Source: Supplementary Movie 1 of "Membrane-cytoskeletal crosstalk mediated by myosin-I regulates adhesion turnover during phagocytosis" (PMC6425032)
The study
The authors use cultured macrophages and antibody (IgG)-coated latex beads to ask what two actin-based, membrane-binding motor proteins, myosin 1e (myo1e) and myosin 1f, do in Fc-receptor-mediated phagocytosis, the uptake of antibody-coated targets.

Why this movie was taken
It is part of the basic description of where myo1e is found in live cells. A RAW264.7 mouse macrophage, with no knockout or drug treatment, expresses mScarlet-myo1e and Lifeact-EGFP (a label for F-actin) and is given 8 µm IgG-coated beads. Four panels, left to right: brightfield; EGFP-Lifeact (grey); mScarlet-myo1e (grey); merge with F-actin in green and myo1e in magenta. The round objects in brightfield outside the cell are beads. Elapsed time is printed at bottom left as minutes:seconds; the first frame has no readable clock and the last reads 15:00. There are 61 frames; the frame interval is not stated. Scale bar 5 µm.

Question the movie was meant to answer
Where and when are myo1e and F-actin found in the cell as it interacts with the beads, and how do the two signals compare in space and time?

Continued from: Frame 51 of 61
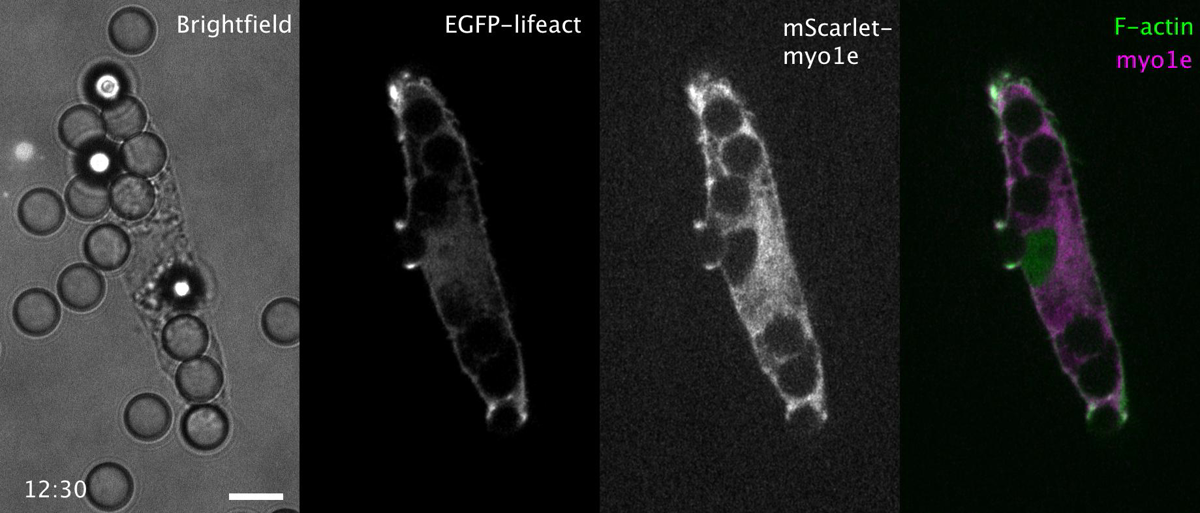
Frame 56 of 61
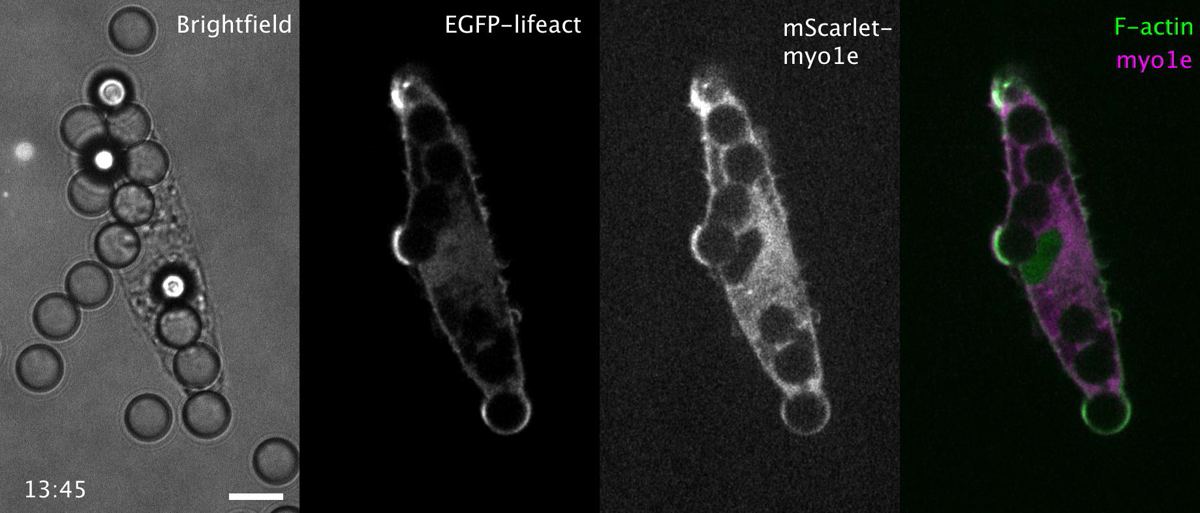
The macrophage closes the flank cup in this plane, and myo1e crosses the final gap before F-actin does. The bright arm tips pass the bead's widest point and, at 13:30, a thin continuous line of myo1e already joins them across the outer face while Lifeact still shows an almost empty gap. By 13:45 F-actin fills that gap and both labels form an intense crescent, with the base beside the nucleus still weak. Myo1e, a membrane binder, may therefore enter the closing rim ahead of dense actin assembly. It could also have been imaged slightly later while the gap closed fast, since the exposure order is unknown. Sealing is again not shown.

The sixth bead gains a faint continuous ring by 13:30, still strengthening on its outer side at 13:45. There, and around the third and fourth beads earlier, myo1e shows no clear lead, so the order is not uniform.

The flank bead also moves slightly inward as the nucleus becomes indented beside it, suggesting that uptake pushes against the nucleus.

At the opposite end, both labels form a small ring that coincides with the bead above focus, consistent with a section through a cup, and the plaque I assigned to the second bead may belong partly to that bead.

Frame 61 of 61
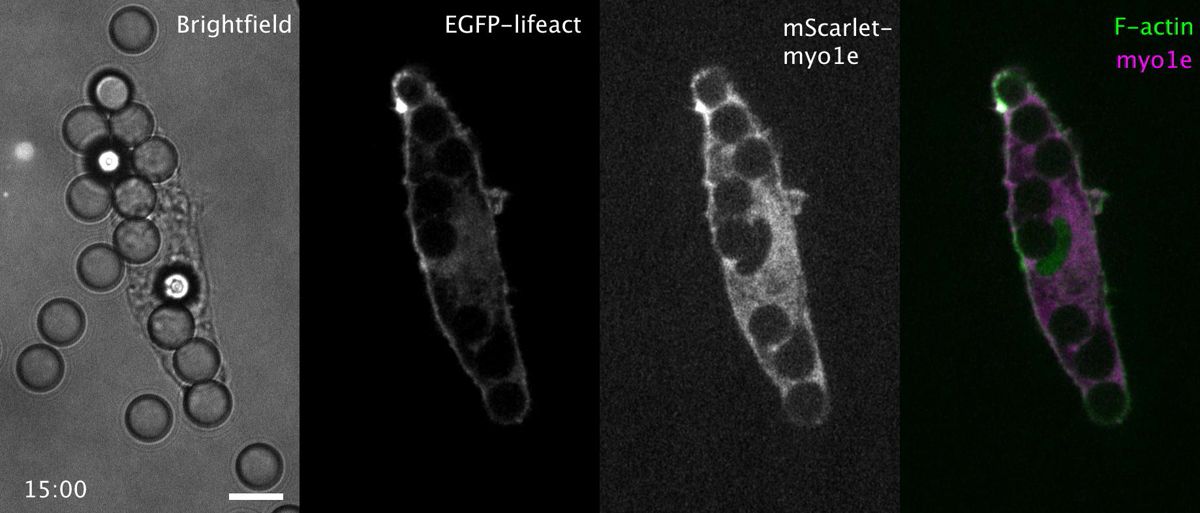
The macrophage dismantles its two latest cups as it draws their beads in. On the flank, the crescent breaks down after 13:45, and myo1e leaves it before F-actin: by 14:30 the outer face keeps about a third of its peak myo1e but over half its F-actin, held in a patch at the lower outer edge. A separate myo1e focus forms beside the nucleus. The bead moves over a third of its diameter inward, the bulge flattens, and the nucleus bends into a crescent around the bead, strengthening the idea that uptake pushes on it. The sixth bead's ring keeps brightening to 14:15, then fades within about 30 s to a thin, cortex-like rim, here with F-actin falling first.

At the opposite end, a bead settles into focus inside a widening ring of both labels, so the ring was probably a section through its cup. The intense plaque stays between this bead and the second, and could serve either. A bead-free flank ruffle closes into a loop, then collapses.

Across the movie, myo1e and F-actin share the advancing rims, but not in perfect step. Myo1e leads at the first bead's far side, slightly at the second bead's arms, and most clearly when the flank cup closes. Co-localization cannot show what myo1e does there, and sealing was never demonstrated.

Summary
Macrophages bind IgG-coated targets with Fc receptors, whose signalling in other work drives Arp2/3-dependent actin assembly around the target. This macrophage engages beads one after another, at both ends and on its flank. At first F-actin and myo1e share bead-free ruffles. From 0:30 both build a cup on the first bead, which looks enclosed in this plane by 2:00. Cups follow on the second bead (about 3:00–6:15), the third (by 4:30), the fourth (6:00–9:15), and the sixth (about 11:45–13:30). A flank bead draws F-actin to its contact by about 8:45, gains two arms by 10:30 and is enclosed in this plane by 13:45. F-actin and myo1e are usually brightest at advancing rims and fade first from the base. Most coats then thin, often within one to two minutes, while beads move inward, including some with no strong coat. A plaque beside the second bead persists for minutes, fluctuating. By 15:00 eight beads lie within or against the cell outline. Sealing was never demonstrated.

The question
The movie answers this well for location and partly for timing. Myo1e occupies a cytoplasmic pool, excluded from the nucleus, and concentrates with F-actin in ruffles and cups. At several rims it runs slightly ahead. It is relatively more advanced on the first bead's far side (frames 6–8), its front lies about 5° of arc beyond F-actin on both arms of the second bead (frames 14–19), and it bridges the flank cup's closing gap in frame 55, one frame before F-actin. No clear lead appears at the third, fourth or sixth beads, and at the flank bead's first contact F-actin rises before myo1e. So the movie supports myo1e leading during closure of some cups, not everywhere. In the companion movie of myo1f, the myosin also extends beyond F-actin at the arm tips. Unknown exposure order, clipped brightness and 15 s sampling limit these comparisons. Departure varies: myo1e leaves the flank crescent before F-actin but falls slightly later at the sixth bead. Thin projections are relatively actin-rich. The scale bar and the stated 8 µm bead size disagree almost twofold, so distances are safest in bead diameters. One cell shows co-localization, not function.

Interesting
Beads keep moving inward without a strong actin coat, as the third does from about 6:30 to 9:15. Dynein contributes to transport of large phagosomes in other work (PMC5719076); cortical contraction or crowding could also move these beads. The movement is clear, the cause unknown. Acute myosin-II inhibition or nocodazole after coat loss, with bead tracking, would separate these.

The nucleus indents and then bends into a crescent around the flank bead (about 12:45–15:00). I am confident of the deformation in this plane, but not that it has consequences. Uptake might strain the nucleus or chromatin, or nuclear stiffness might limit capacity. Three-dimensional imaging with a lamin marker, and uptake after lamin A/C depletion, would test this.

Large vacuoles, prominent at the start, become sparse as beads accumulate (compare frames 1, 32 and 61). They could supply membrane by exocytosis, shrink osmotically, or be displaced from focus. I am moderately sure of the loss in this plane and unsure of its cause. Volume imaging with endosomal and exocytosis markers, plus bead-free controls, would distinguish these.

